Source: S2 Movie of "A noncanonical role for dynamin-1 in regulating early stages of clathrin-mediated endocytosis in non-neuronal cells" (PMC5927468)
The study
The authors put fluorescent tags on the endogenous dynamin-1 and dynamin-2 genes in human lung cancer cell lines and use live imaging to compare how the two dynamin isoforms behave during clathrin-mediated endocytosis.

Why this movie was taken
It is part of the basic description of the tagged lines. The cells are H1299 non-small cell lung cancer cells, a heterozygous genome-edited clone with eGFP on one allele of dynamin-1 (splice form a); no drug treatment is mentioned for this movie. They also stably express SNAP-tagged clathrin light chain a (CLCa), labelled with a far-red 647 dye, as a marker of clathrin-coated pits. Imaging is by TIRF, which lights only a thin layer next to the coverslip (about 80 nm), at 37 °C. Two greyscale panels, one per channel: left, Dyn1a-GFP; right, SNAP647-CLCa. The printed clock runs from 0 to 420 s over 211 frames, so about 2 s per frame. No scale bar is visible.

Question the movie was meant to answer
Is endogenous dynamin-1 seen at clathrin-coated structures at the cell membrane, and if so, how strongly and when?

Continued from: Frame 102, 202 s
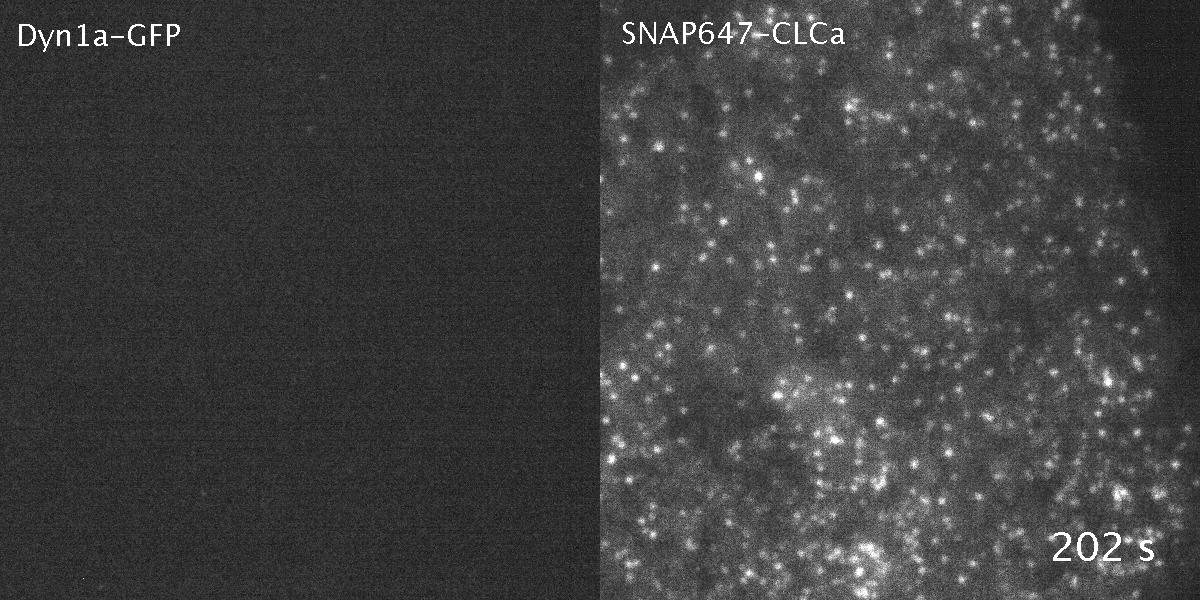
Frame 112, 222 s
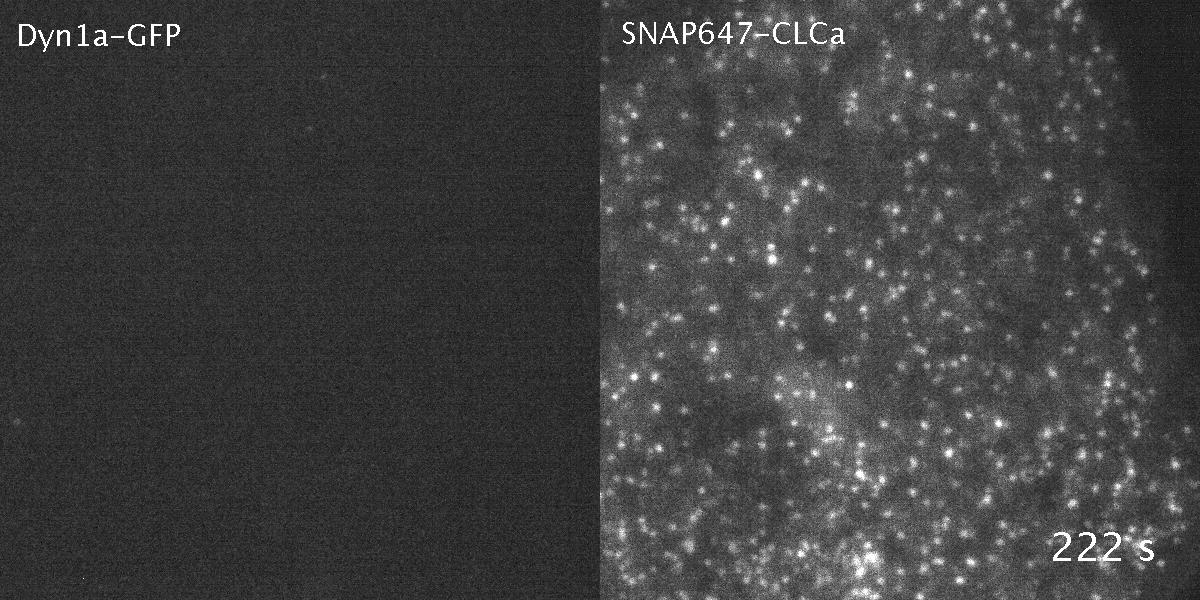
The cell lets some coats build gradually at fixed sites while others drop out within seconds, and neither draws a visible Dyn1a burst. At the margin-side edge of the hazy patch, a stationary CLCa punctum is modest at 212-216 s and bright by 222 s, as expected of a pit adding triskelia. Farther below the patch, a compact punctum holds steady to 218 s and is hard to find at 222 s. That abrupt loss fits scission followed by uncoating or exit from the TIRF layer, though coat collapse remains possible.

The steady punctum beside the patch's lower edge stays bright to 218 s and only begins to weaken at 220-222 s, now about 75 s old. That is long for an average pit but short of the several minutes reported for plaques in other cells (PMC2731173).

A Dyn1a-GFP spot appears at the left edge of the imaged area at 204 s and is still there at 222 s. It lasts too long to be noise, but the nearest CLCa punctum is clearly separate from it, so it is not evidence of recruitment to a pit. The two upper spots remain fixed.

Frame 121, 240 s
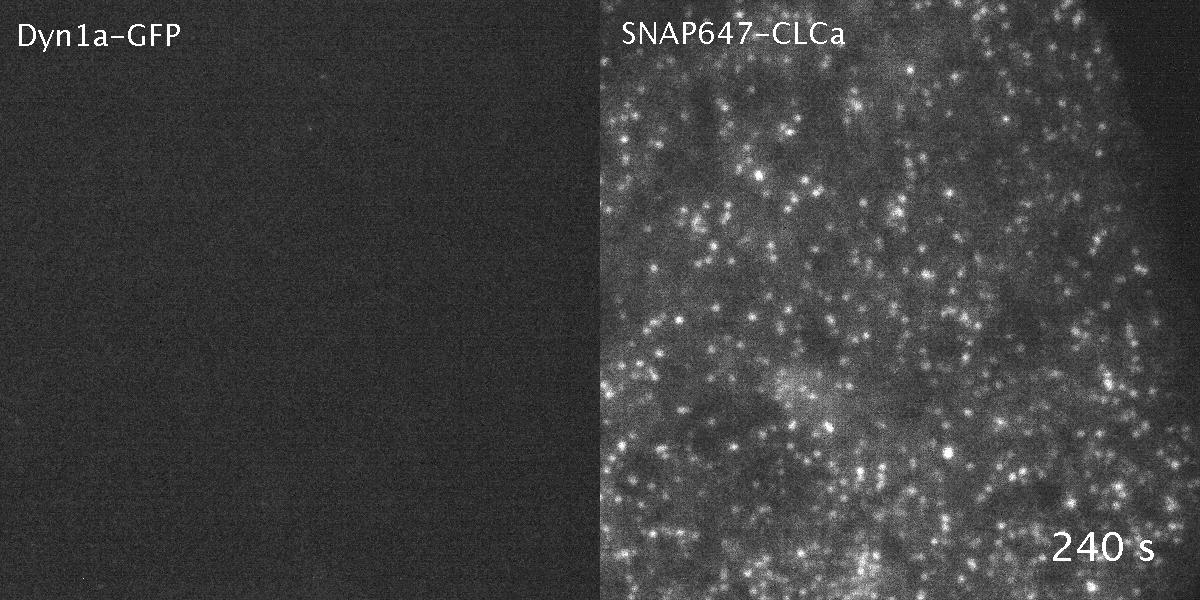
The cell loses several bright coats within seconds while one keeps growing, and tagged dynamin-1 visibly joins neither. At the margin-side edge of the hazy patch, the CLCa punctum that brightened by 222 s stays prominent to 228 s, then falls sharply by 232 s, leaving only a weak signal. Growth in place followed by a steep loss fits pit maturation and scission. The long-lived punctum beside the patch's lower edge is lost by 226 s, about 80 s after it became distinct, so it was not a permanent lattice. Above the patch, a tight pair holds bright to 236 s and both members dim by 240 s. Such a joint loss could be two neighbouring pits finishing together, or one clathrin-bearing carrier moving deeper. Below and to the margin side of the patch, another stationary punctum brightens to 240 s, suggesting continued clathrin addition.

Dyn1a-GFP stays at background at all these sites. The spot at the left edge of the imaged area is lost by 230 s, after about 26 s, and the low spot fades out by 236 s. Unbinding, bleaching or a dark state of the GFP could explain either. The two upper spots remain.

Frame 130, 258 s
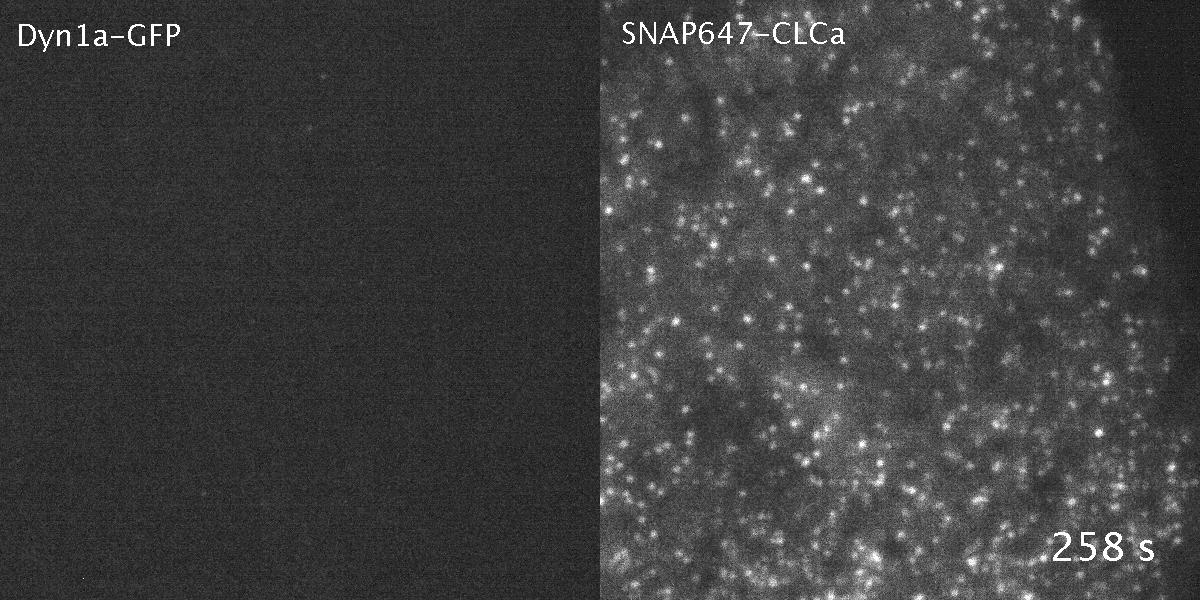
The cell finishes one large coat and holds another nearer the margin, with no visible dynamin-1 at either. The stationary CLCa punctum below the hazy patch that had been brightening is still intense at 244 s, falls sharply by 246 s and is lost by 248 s. Growth followed by loss within about 4 s fits scission with rapid uncoating or departure from the TIRF layer, and argues against a long-lived lattice. Toward the margin, a punctum that was modest at 240-242 s is bright by 244 s and holds near that level to 258 s. So quick a rise suggests clathrin arriving already assembled, or a second pit beside the first, more than slow triskelion addition.

Between them, clathrin gathers into an irregular row by 246 s, is briefly compact at 252 s and loosens again, more like mobile carriers than a single pit. A close pair near the margin persists throughout.

Dyn1a-GFP shows no burst as the large coat disappears, so any tagged dynamin-1 acting there stays below detection, and other dynamin may have done the work. The low spot, dark at 240-242 s, is faintly back at its old site by 250 s. The two upper spots remain fixed.

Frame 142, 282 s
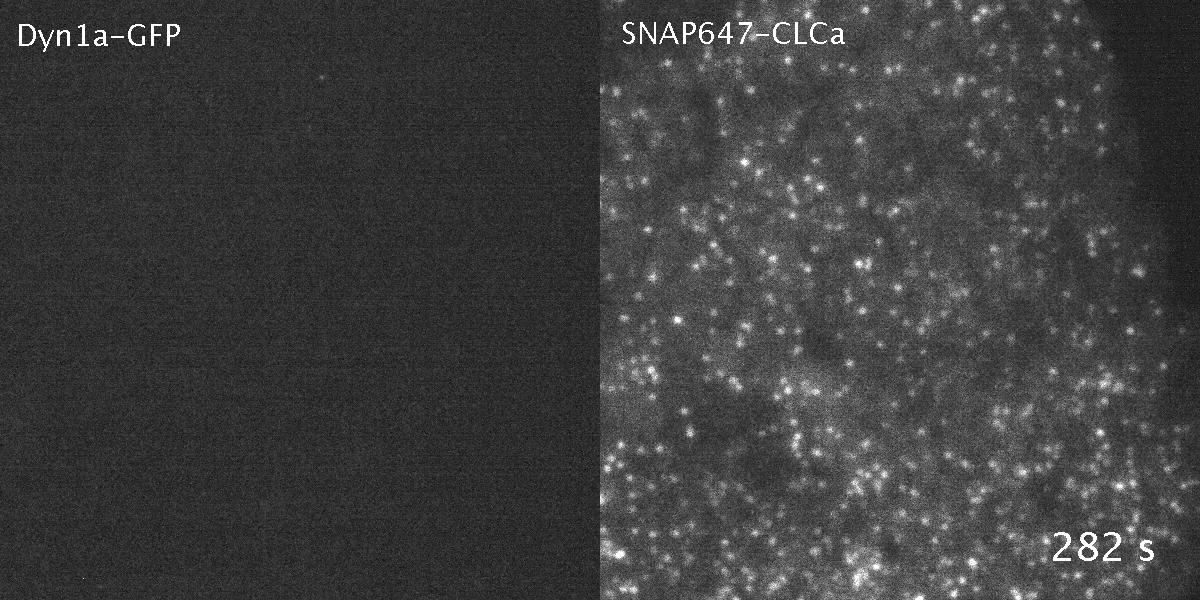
The cell returns clathrin to one site within seconds and holds several pits in place, while tagged dynamin-1 stays undetected at all of them. Between the hazy patch and the margin, a CLCa punctum that was bright up to 252 s and weak at 254-258 s is bright again at the same place by 262 s, then stays fixed and somewhat dimmer through 282 s. So fast a recovery suggests a coated structure moving out of and back into the TIRF layer, or a second coat at a favoured site, rather than one pit growing from nothing. The bright punctum nearer the margin drops abruptly between 260 and 262 s, consistent with internalization or coat loss.

Below the patch, a loose ring of puncta persists from about 262 to 282 s, more like neighbouring pits than passing carriers. A brighter cluster beneath it flares at 278 s and is lost by 282 s, as a carrier crossing the TIRF layer would be.

Dyn1a-GFP shows no burst at these sites. The uppermost spot remains. The low one stays at its site but varies in strength and is faint at 282 s, more like flickering of a few fluorophores than recruitment.

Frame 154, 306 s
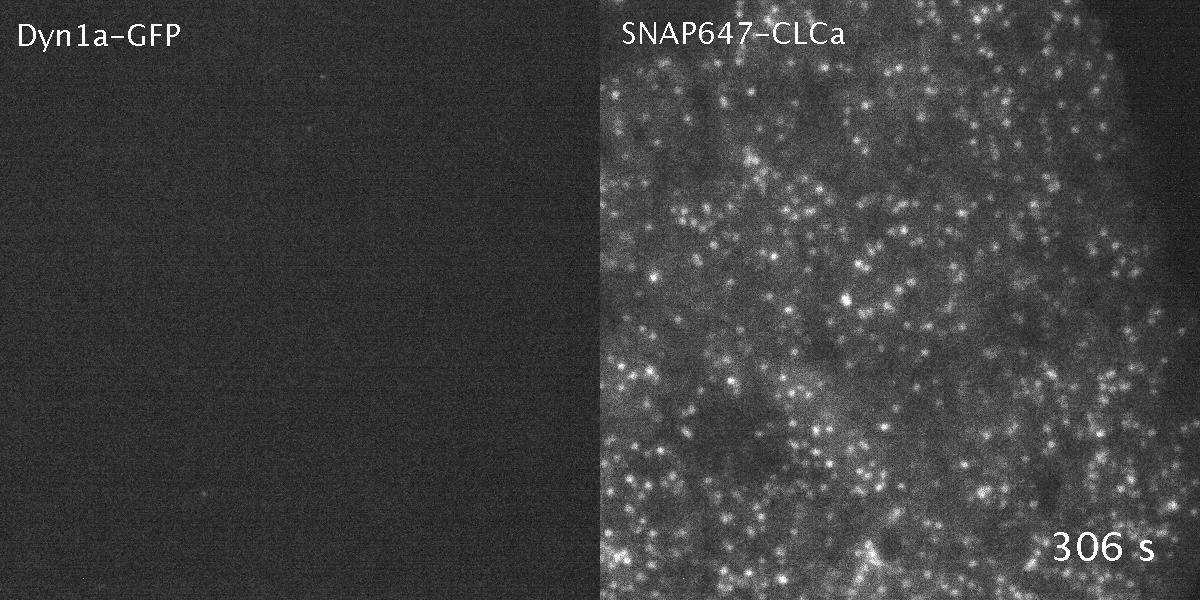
The cell builds up at least two coats at fixed sites while it disperses a crowded group, and tagged dynamin-1 stays undetected at all three. Above the hazy patch, a CLCa punctum that is weak at 286 s strengthens by 290 s, is very bright by 294 s and holds its position to 306 s, consistent with a pit adding triskelia or with a second pit forming beside it. On the margin side of the patch, another brightens more slowly from about 290 to 306 s, a pace better suited to ordinary coat growth.

The ring of puncta below the patch draws tighter by 290-294 s, then loosens and dims by 302-306 s. This shifting suggests mobile carriers contribute, so my reading of neighbouring pits was too simple.

The low Dyn1a-GFP spot brightens again at its old site from 286 s and remains at 306 s. Recovery at one fixed place, without a clear CLCa partner, suits a few flickering or re-binding molecules at a non-endocytic site and argues against scission.

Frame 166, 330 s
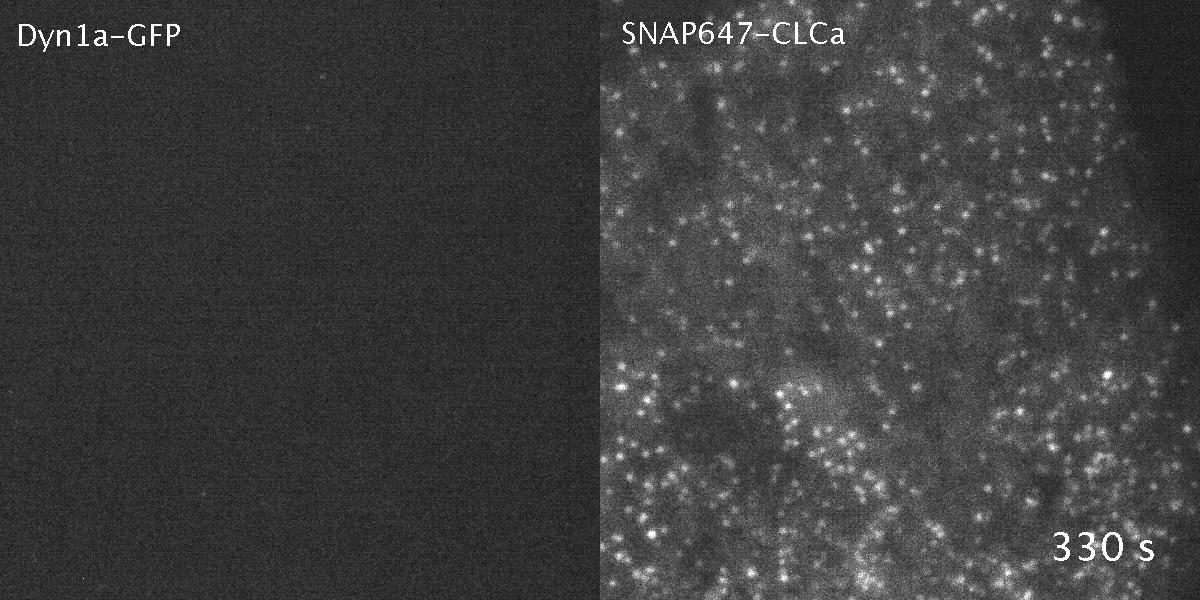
The cell finishes the coat that had grown above the hazy patch, and it does so without visible dynamin-1. This CLCa punctum stays intense to 314 s, dims in place by 318-322 s and is almost gone by 326 s, about 40 s after it began to strengthen. Growth and loss at one fixed site fit a pit maturing, pinching off and then uncoating or leaving the TIRF layer, though collapse of the coat would look similar. On the patch's margin side, the slower-growing punctum stays bright to 310 s, is almost lost at 312-318 s, and clathrin is back at the same site by 324-328 s before weakening again. One coat ending and a smaller one starting in its place would explain this, as would movement in and out of the TIRF layer.

Near the margin, another punctum brightens in place from about 318 to 330 s, probably by adding triskelia. The low irregular cluster repeatedly brightens before loosening by 330 s, more like mobile carriers or overlapping structures than one pit.

Dyn1a-GFP shows no burst as the bright coat disappears. The uppermost and low spots remain fixed, unaffected by this turnover.

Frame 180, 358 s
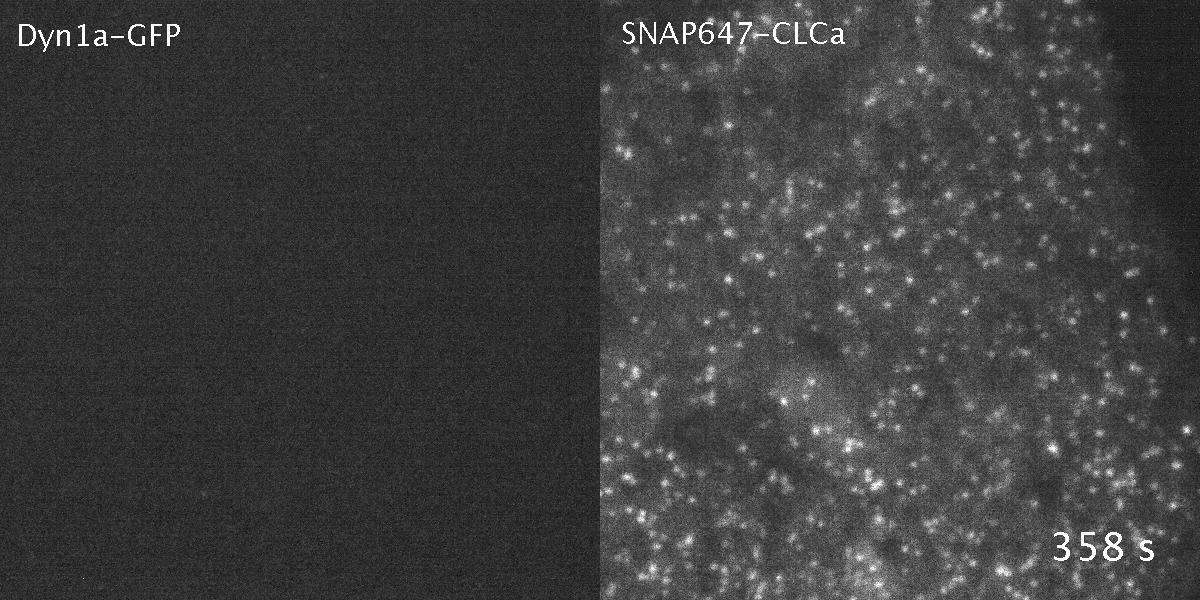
The cell finishes several coats within seconds while it holds others at the membrane, and no tagged dynamin-1 appears at either kind. The CLCa punctum that had brightened near the margin by 330 s drops at 334 s and no longer stands out by 340 s. A compact punctum low on the inner side of the hazy patch stays bright to 334 s and is also lost by 340 s. Both losses fit scission followed by uncoating, though coat collapse would look alike.

At the patch's lower edge, two neighbouring assemblies are both weak at 330 s. One strengthens by 334 s and the other by 338 s; the second dims at 356-358 s while the first stays bright in place. The two behave as adjacent coats at a favoured site, each with its own timing. At the lower end of this row, another assembly stays fixed throughout, while the surrounding puncta thin out, so fixed coats and mobile carriers probably mix here.

Dyn1a-GFP shows no burst at any of these sites. The low and uppermost spots persist, neither following the clathrin turnover.

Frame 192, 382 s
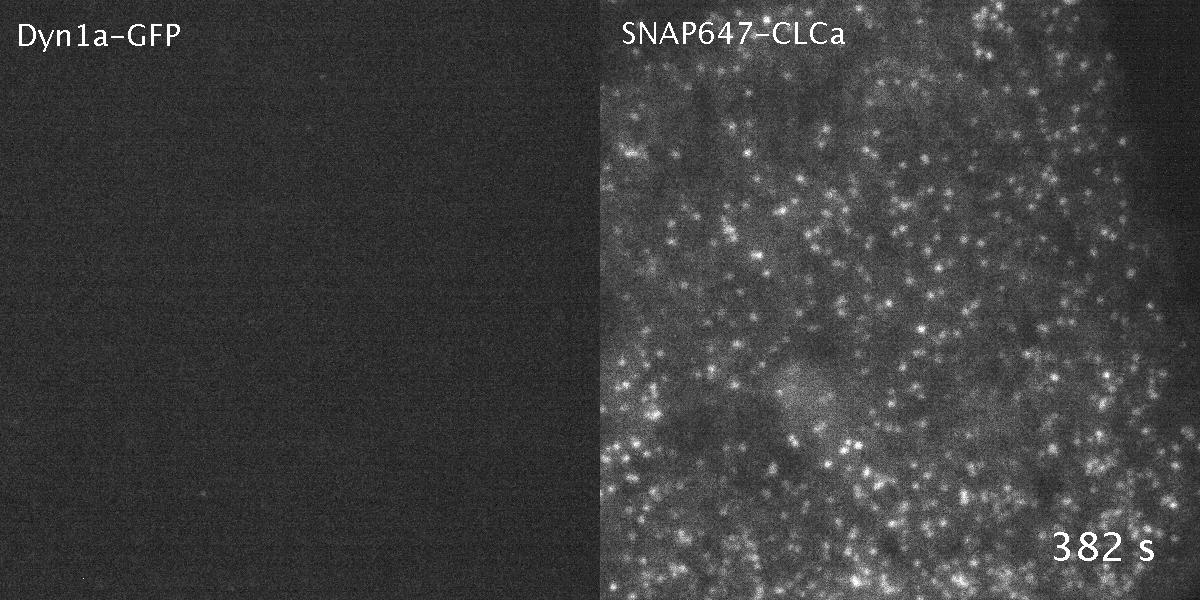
The cell keeps reusing the edge of the hazy patch as a clathrin-rich site while individual coats mature elsewhere, and tagged dynamin-1 visibly joins neither. At the patch's lower edge, the long-lasting CLCa punctum stays strong to 366 s, dims sharply by 370 s and is lost by 374 s, as scission with uncoating, or coat collapse, would produce. A short row beside it is bright by 374-378 s and partly remains at 382 s, so new pits or carriers occupy the same neighbourhood within seconds.

Farther toward the margin, a bright punctum drops after 362 s but leaves a weaker signal in place, suggesting partial coat loss or a neighbouring pit. Another holds its position throughout. Between these and the cell centre, a stationary punctum that is weak at 370-374 s brightens to 382 s, probably by adding triskelia.

Dyn1a-GFP shows no burst at these sites. The uppermost and low spots remain fixed at about their earlier strength.

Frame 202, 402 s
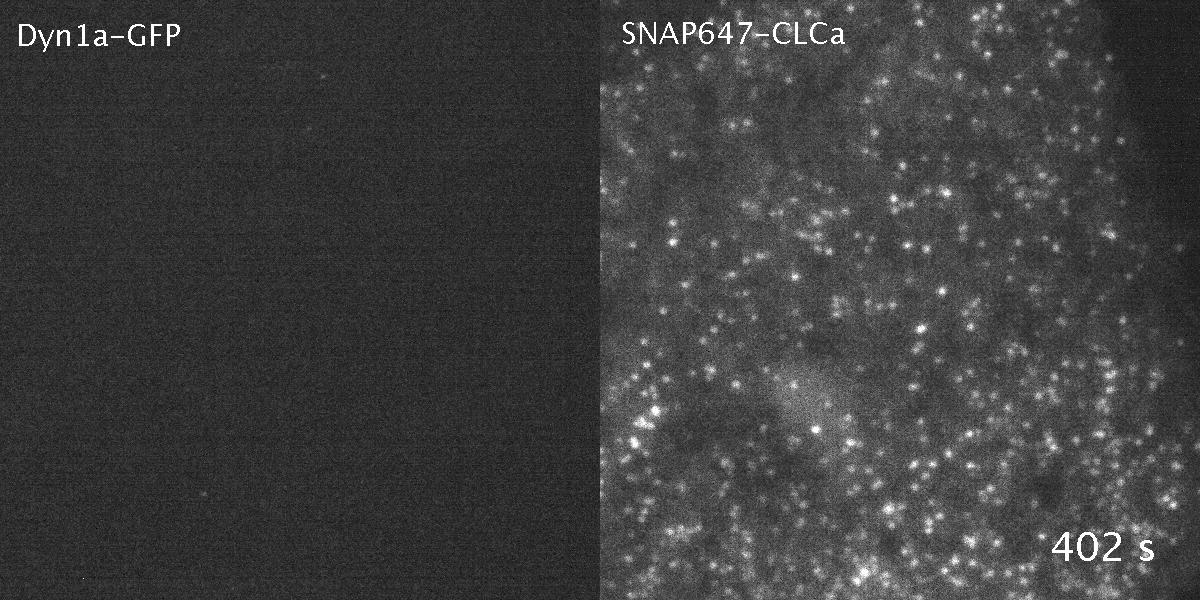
The cell clears one set of coats from the hazy patch's lower edge and rebuilds another at a site it had used before, with no visible dynamin-1 at either step. The short CLCa row bright at 382 s loses most of its signal by 386 s, and its lower member stays fixed to 388 s before dimming by 392 s. Just inside the edge, a punctum emerges from about 384 s and brightens in place to 402 s, as a pit adding triskelia would. It sits where the long-lasting punctum was lost about ten seconds earlier, as closely as this imaging can tell. Such reuse of one spot resembles the hot spots where coated pits form consecutively in other cells (PMC2731173).

Between the patch and the margin, another punctum keeps its position for all 20 s and so has the slower turnover of a longer-lived coat. Lower down, a bright cluster flares at 392 s and is lost by 396 s, more like a passing carrier than a maturing pit.

Dyn1a-GFP shows no burst at these sites. Its two upper spots and the low one remain fixed through the turnover, still without clear CLCa partners.

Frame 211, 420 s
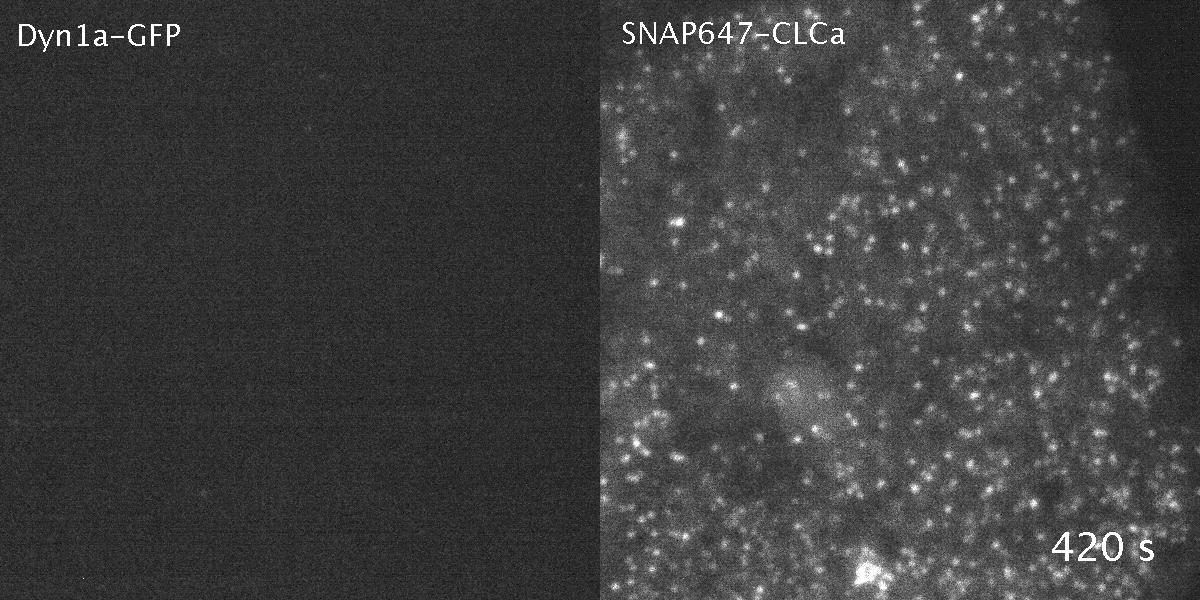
The cell is still turning over its coats as the movie ends, and tagged dynamin-1 stays out of view. The CLCa punctum that had been growing just inside the hazy patch's lower edge holds its position but is dimmer from about 416 s, without completing a visible loss. Between the patch and the margin, a bright punctum lasts to 412 s, weakens by 414-416 s and leaves only a diffuse signal by 420 s, as scission with uncoating or coat collapse could produce. At the bottom of the imaged area, clathrin gathers from about 406 s into a large, intense, irregular mass that is greatest at 420 s, too big for one pit and probably clustered endosomes or lattices.

Dyn1a-GFP shows no burst. The low spot is as strong as at the start, while the two upper ones have less than half their first brightness, probably from bleaching. Over 420 s, coats formed and vanished without visible dynamin-1, so tagged recruitment is rare or below detection here. Dynamin-2 probably does most of the scission. In other work, phosphorylation of Ser774 by GSK3β inhibits dynamin-1 (PMC8065113), a possible contributor here.

